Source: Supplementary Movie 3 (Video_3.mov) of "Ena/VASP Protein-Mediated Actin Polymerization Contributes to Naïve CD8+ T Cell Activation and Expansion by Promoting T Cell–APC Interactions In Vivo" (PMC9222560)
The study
The authors compare T cells from normal mice (WT) with T cells from mice lacking both EVL and VASP (dKO), two proteins that help elongate actin filaments, and test what these proteins do during T cell priming by antigen presenting cells.

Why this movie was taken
It is an example from the imaging of priming. Dye-labelled OT-I T cells, which recognise an ovalbumin peptide, were transferred in low numbers into WT mice: WT OT-I (cyan) and dKO OT-I (green), with polyclonal WT T cells (yellow) as a non-specific control. A day later, activated, ovalbumin-peptide-pulsed dendritic cells (BMDC, tdTomato, red) were injected into the footpads. After 13 h the draining popliteal lymph node was removed, kept warm and perfused, and filmed by two-photon microscopy. Single panel; frames 30 s apart, clock in min:sec, 00:00 to 29:30. Scale bar 30 µm. Coloured lines are computed T cell tracks over the 30 min, already drawn in the first frame.

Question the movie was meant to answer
How do the three kinds of T cell move, and how do they interact with the dendritic cells, in a lymph node containing antigen-bearing dendritic cells?

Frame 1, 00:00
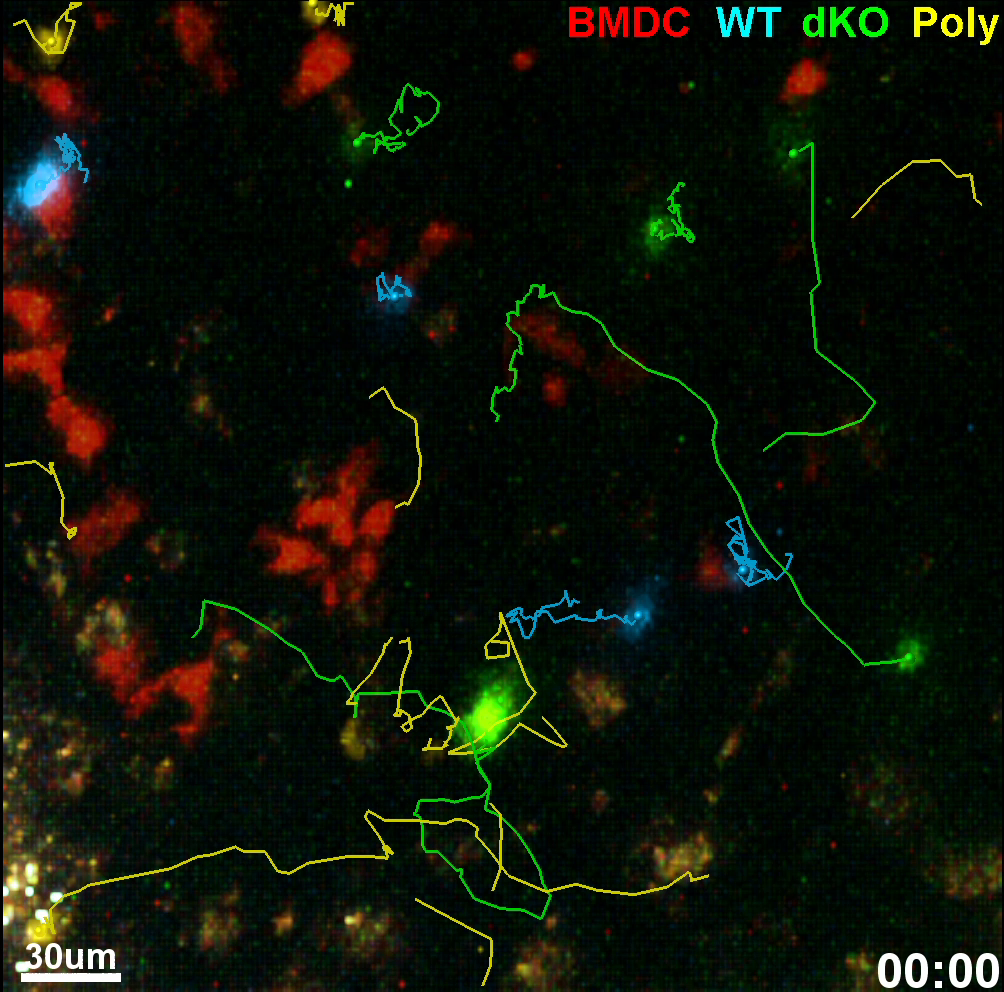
This is the T cell zone of a lymph node during CD8+ priming. Naïve T cells normally crawl through it at roughly 10 µm/min, driven by actin polymerisation at the leading edge, and scan dendritic cells for their peptide–MHC. When the receptor binds its ligand, calcium signalling and LFA-1 adhesion stop the cell and a synapse forms; in other studies, long contacts dominate about 8–20 h after T cells enter a node containing antigen-bearing dendritic cells, or start at once if peptide is abundant (PMC6743022). The 13 h here also include the dendritic cells' journey from the footpad, so contacts may be younger than that and the phase can only be guessed. Because EVL and VASP promote actin filament elongation, their loss could affect crawling, finding dendritic cells, or holding on to them. The polyclonal cells, mostly blind to the peptide, report background motility.

Priming already seems under way. One WT OT-I cell is pressed along a dendritic cell and another sits beside a smaller one, though overlap in the image cannot prove membrane contact. The tracks, which show the coming 30 min, keep most WT cells within a small area, as expected of arrested cells. The dKO cells are mixed: two stay fairly local, while others, including one starting far from any visible dendritic cell, will travel long distances, so loss of EVL and VASP has not abolished motility. Several polyclonal cells also roam. With so few cells, this only suggests a difference.

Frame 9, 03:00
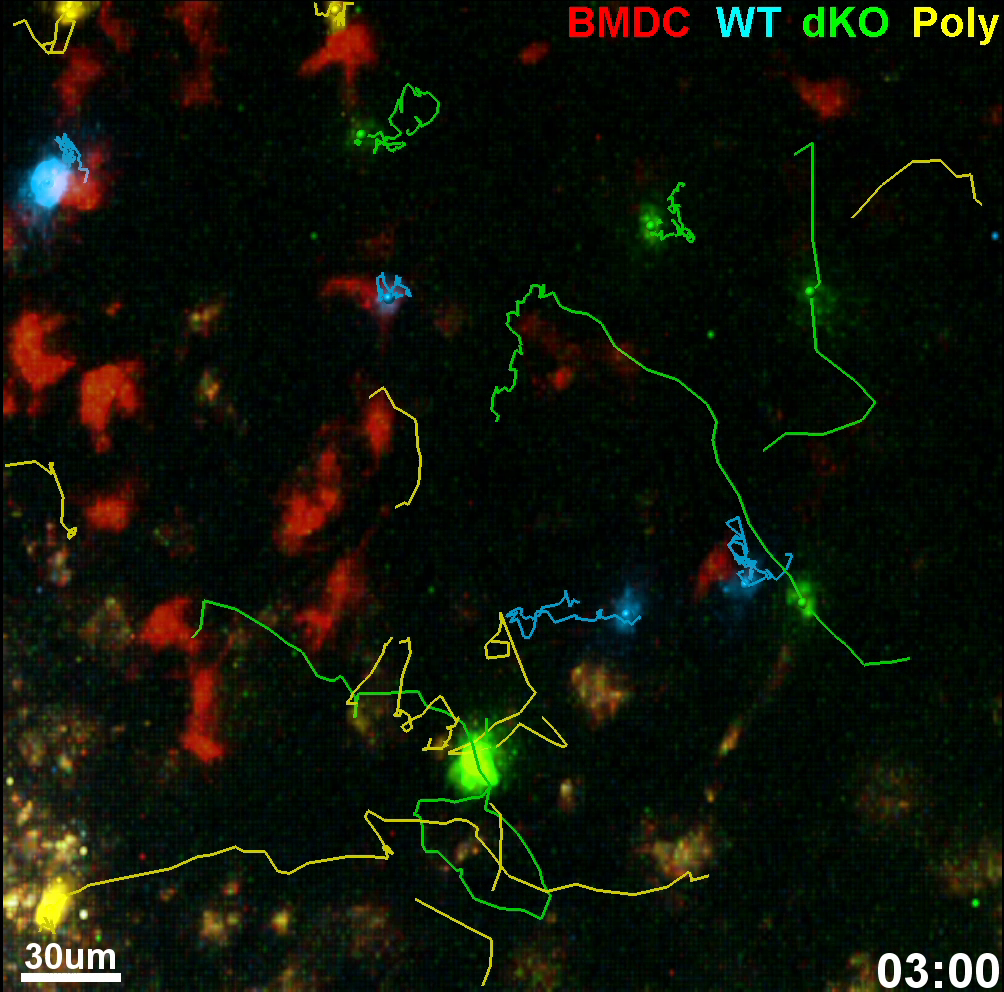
The WT OT-I cells hold their positions while the dendritic cells around them keep changing shape, as expected if antigen has stopped the T cells without freezing their partners. The brightest WT cell moves only a few micrometres as its dendritic cell shifts around its flank, still apposed. At the second local WT cell, a dendritic cell now spreads a process across it, so the dendritic cell may help make the encounter. The third stays beside its small partner.

Among dKO cells, two stay almost in place, while two crawl about 40–45 µm in 3 min, roughly 13–15 µm/min. Actin-driven crawling can thus reach normal naïve T cell speeds without EVL and VASP. Neither runner clearly touches a dendritic cell, so these runs may be search rather than failed adhesion. The brightest dKO cell makes slower, back-and-forth progress.

The clustered dendritic cells separate into individual elongated cells with thin trailing or probing processes, probably by amoeboid crawling, which changes the surface available for scanning.

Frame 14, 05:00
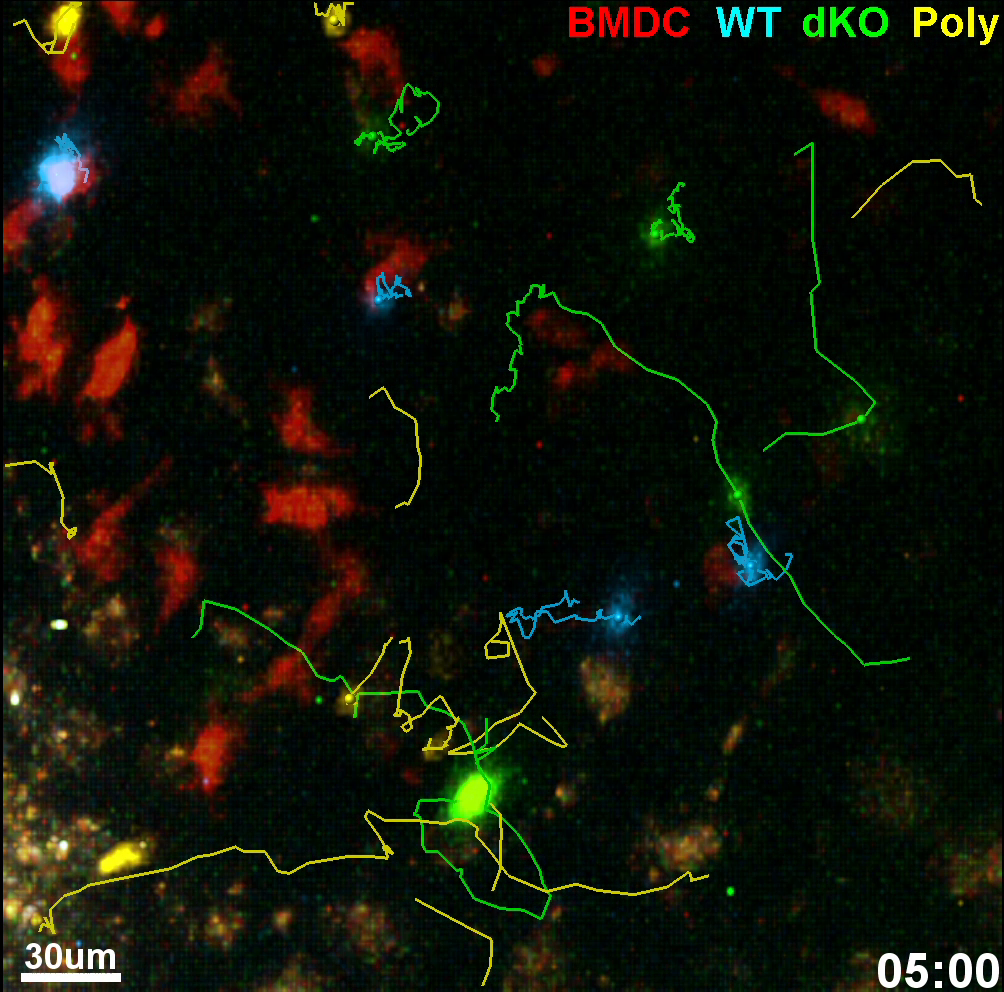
The two dKO runners keep searching fast, so their motor works well without EVL and VASP: each covers roughly 40–50 µm in 2 min, about 20 µm/min or more. One slides past the WT OT-I cell held beside its small dendritic cell without visibly slowing. This is the first close pass, and it hints at weak stopping, but the WT cell lies between them, so the runner may never have touched the dendritic cell membrane. The other brakes from about 36 to 14 µm/min as it turns sharply beside a faint dendritic cell. It may be scanning that cell, or simply following stromal fibres round a bend; both cells are dim, probably near the edge of the imaged depth, so contact cannot be judged.

The WT cells keep their partners even as those partners reshape: one dendritic cell shifts from the flank to above its T cell, and the T cell moves only a few micrometres. A fourth WT cell also stays local with no labelled dendritic cell nearby, as does one dKO cell, so slow movement alone does not prove contact.

A polyclonal cell leaves its spot, elongates along its path and crawls about 25 µm, showing the tissue still permits background motility.

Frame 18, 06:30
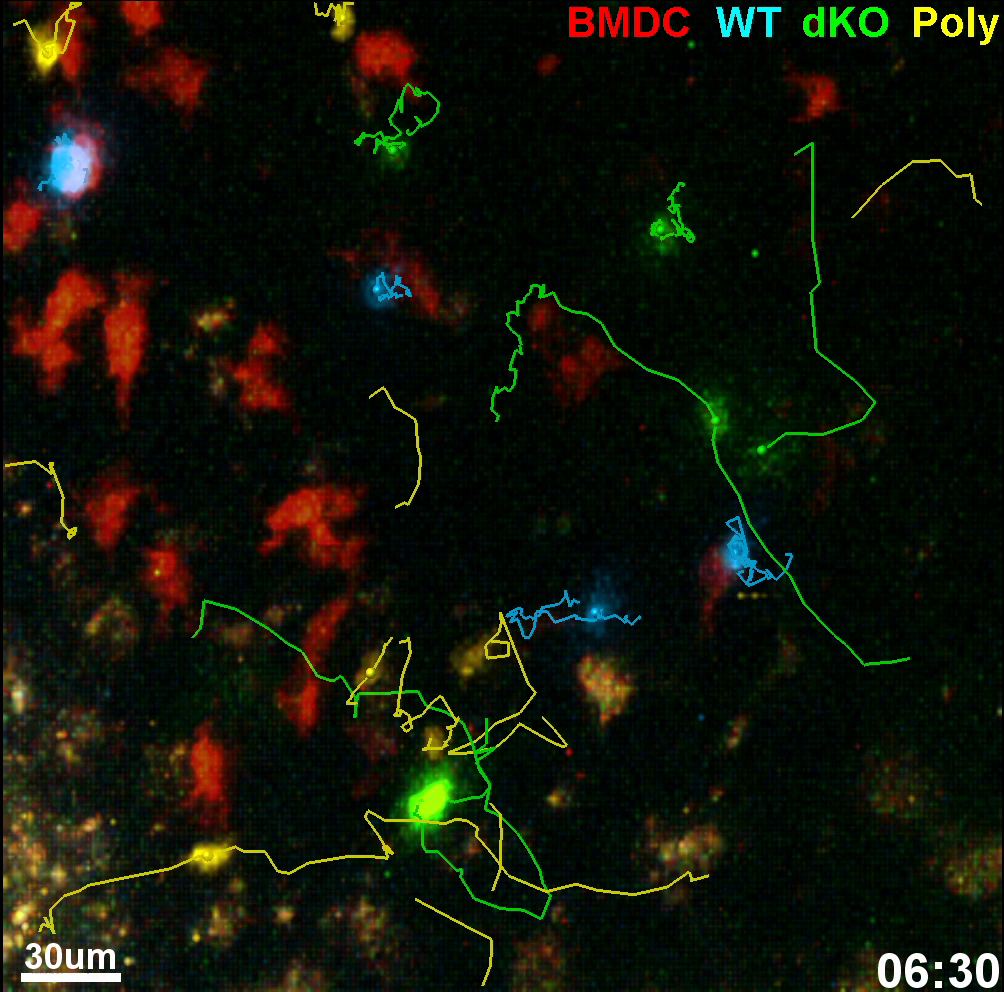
The WT OT-I cells and their dendritic cells behave as coupled pairs: the T cells stay adhesive while their partners move and reshape. The brightest WT cell shifts only about 5 µm as its dendritic cell curves around its flank, and the cell beside the small dendritic cell moves about 6 µm with its partner still apposed as that partner extends a process. This fits adhesion that yields rather than a rigid anchor. By contrast, a dendritic cell near one local dKO cell rounds up and withdraws, and the gap widens without the T cell following, though contact was never clear.

Both dKO runners keep crawling, at about 17 and 22 µm/min on average. One picks up again to about 25 µm/min as it leaves the faint dendritic cell it turned beside, so that meeting did not hold it, then eases and reaches its track's end, probably leaving the imaged depth. The other slows modestly with no dendritic cell beside it, and a bright polyclonal cell slows too, so antigen need not be the cause; ordinary crawling is stop-and-go. The remaining runner heads toward dendritic cells, a better test of capture than its earlier pass.

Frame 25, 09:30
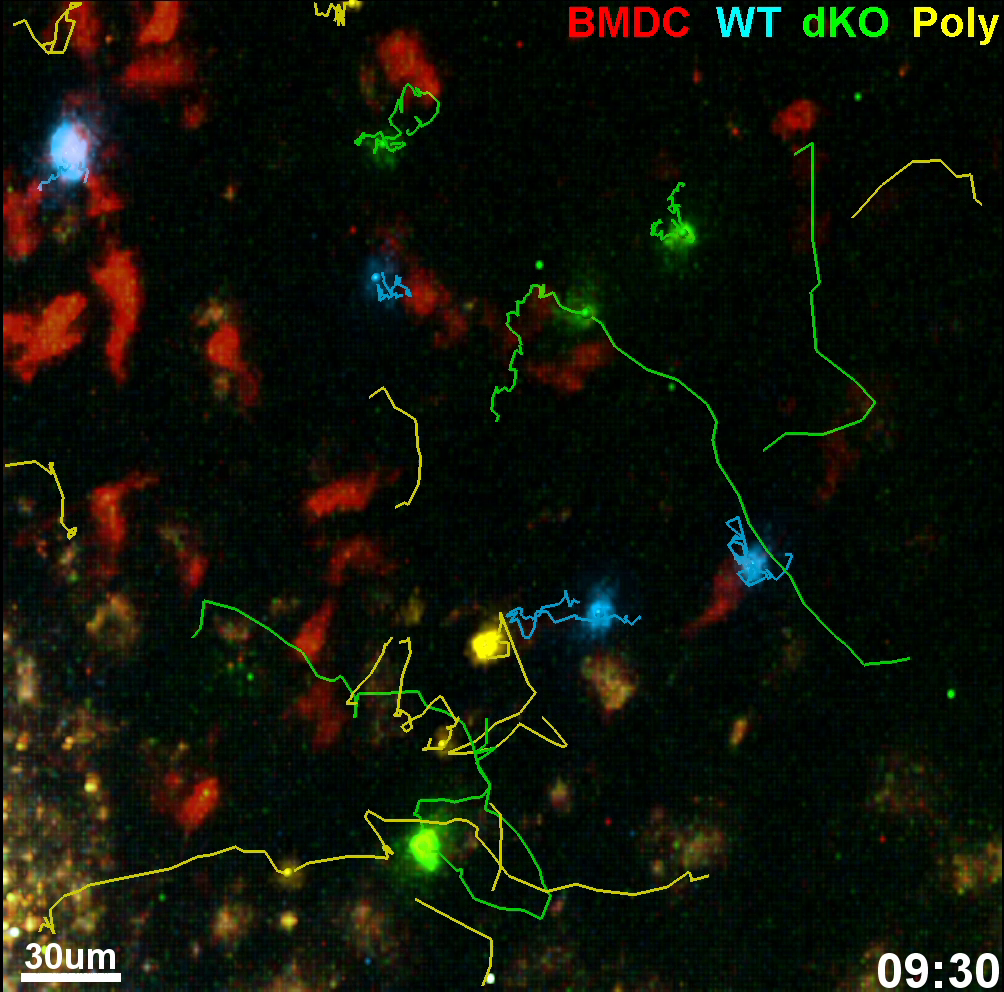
A cell lacking EVL and VASP meets two dendritic cells in turn and treats them differently, the first good test of capture. The remaining dKO runner covers about 50 µm in 3 min, peaking near 25 µm/min. At 08:30 its flank presses against the tip of one dendritic cell, yet it leaves at about 18 µm/min and a gap opens within 30 s. It then drops to about 9 µm/min as it comes up to a second dendritic cell just ahead. Too little peptide on the first, too brief a touch, or weak adhesion could explain the pass; slowing at the second suggests it may now be sensing peptide–MHC, although its earlier pauses came without a clear partner. Its remaining track turns into short, jagged steps, so it will probably stay slower; whether it holds on is still open.

The WT pairs persist. The cell beside the small dendritic cell moves about 6 µm while its partner stretches into a thin tail, its tip still against the T cell, consistent with an adhesive tether. The brightest WT cell shifts about 5 µm and stays apposed.

The brightest dKO cell drifts at about 5 µm/min without a visible partner, while a polyclonal cell crawls at about 8 µm/min, so slowness alone does not report antigen recognition.

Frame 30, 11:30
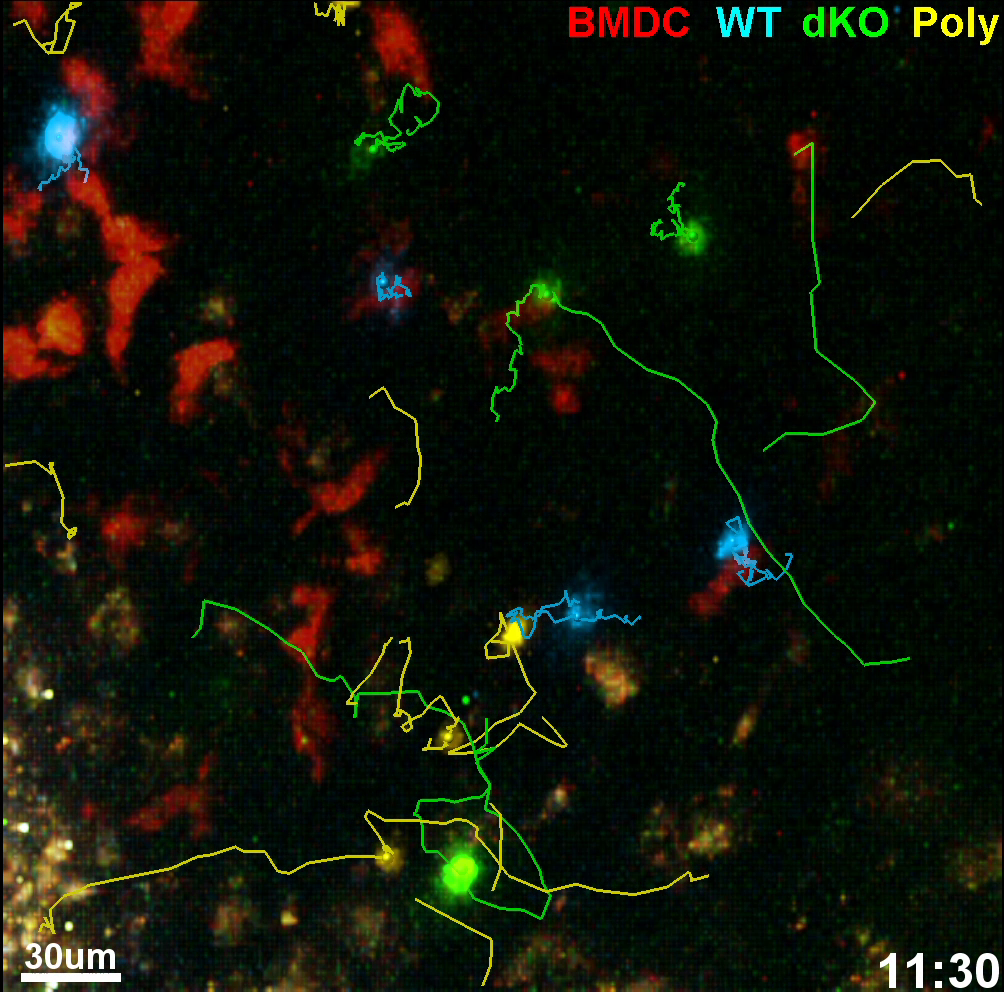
The dKO runner now looks at least transiently captured. It creeps about 14 µm along the dendritic cell in 2 min, and after a brief lurch its last steps fall to about 5 µm/min, while the dendritic cell stays against its flank. The slowdown outlasts a single pause and coincides with a partner, so peptide–MHC recognition and adhesion probably brake it. EVL and VASP then seem dispensable for starting to stop, while holding on remains untested.

WT pairs stay intact as both partners move. The cell beside the small dendritic cell shifts about 9 µm, with its partner still abutting it, and another dendritic cell spreads over a second WT cell, probably enlarging their shared surface.

Unpartnered cells show why pauses alone mislead: the brightest dKO cell sits nearly still, steps about 8 µm in 30 s, then stops, and a polyclonal cell bursts to nearly 30 µm/min before slowing. Both fit ordinary stop-and-go crawling.

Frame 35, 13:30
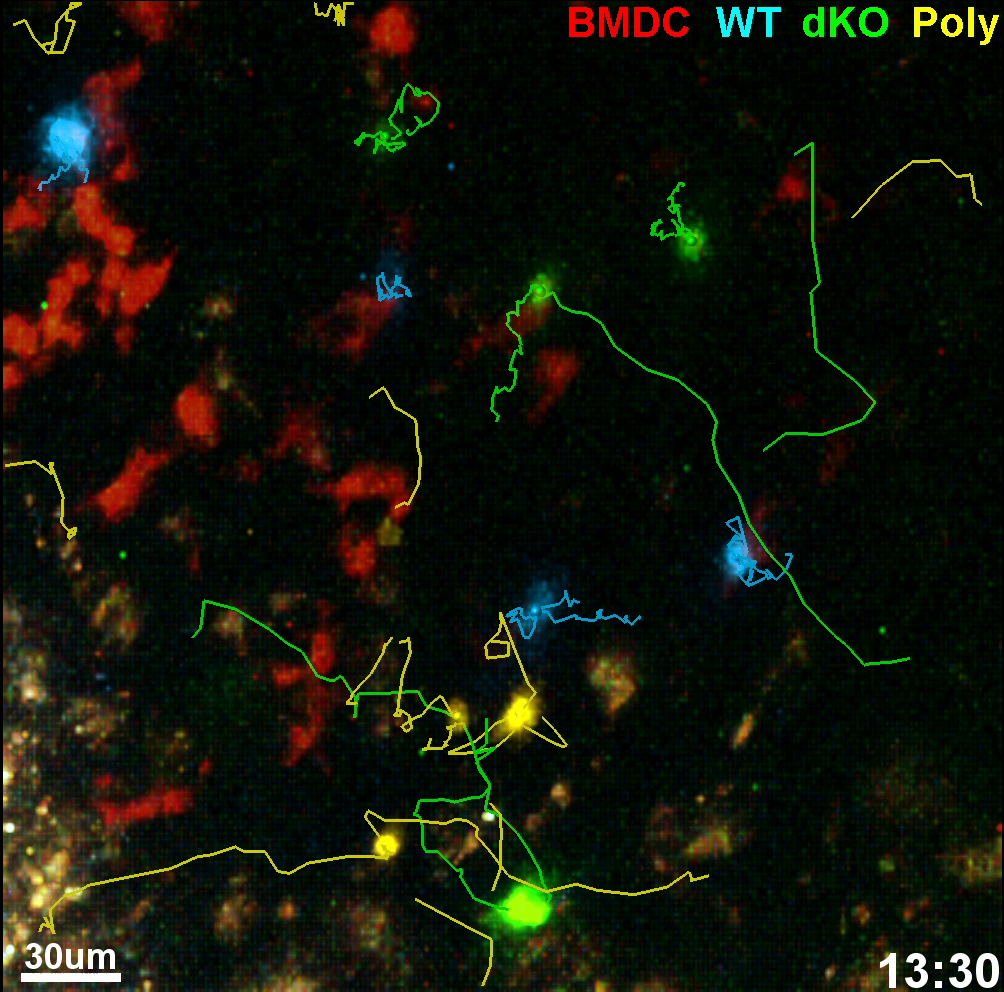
The captured dKO cell is now holding its dendritic cell: it stays within about 2 µm of its place over 2 min, with the dendritic cell still against it. That extends the slowdown into a local arrest of several minutes, so early adhesion, probably through T cell receptor signalling and LFA-1, can form and last this long without EVL and VASP. Long-term stability is untested.

The WT pair with the small dendritic cell is more mobile than it seemed: the dendritic cell's main body passes from one side of the T cell to the other while the T cell shifts only about 4 µm, as if the contact slides over its surface. The dendritic cell over a second WT cell also slides partly away, and that T cell does not follow.

The unpartnered brightest dKO cell instead elongates and runs about 20 µm, mostly after 12:00. A bright polyclonal cell also runs about 25 µm, while a fainter one arrives beside a dendritic cell, a useful non-specific comparison.

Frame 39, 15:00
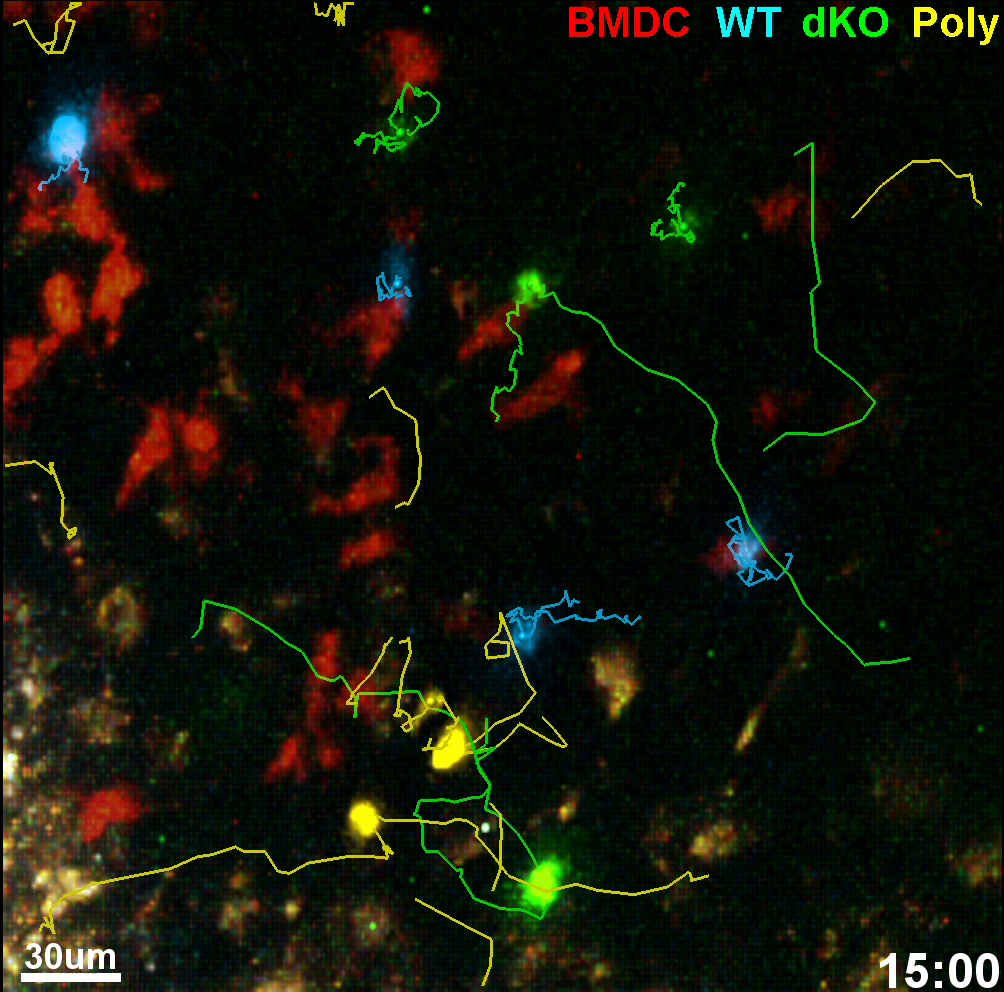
The captured dKO cell keeps its dendritic cell, even as both move. It shifts about 4 µm toward its partner, whose tip still reaches its flank, so the adhesion appears to yield with the dendritic cell, as in the WT pairs. This is now several minutes of apparent contact without EVL and VASP, though overlap cannot prove a synapse.

Dendritic cells keep remodelling the WT encounters. The small one slides back across its T cell to the opposite side while the T cell moves only about 3 µm. The dendritic cell that had partly left the second WT cell now sends a process back to it, so that separation was not final.

The faint polyclonal cell fades from view beside its dendritic cell by 14:30, probably leaving the imaged depth, so that comparison is inconclusive. Elsewhere, a bright polyclonal cell crawls about 23 µm, and the brightest dKO cell turns sharply and continues at roughly 10 µm/min: motility persists without a visible partner.

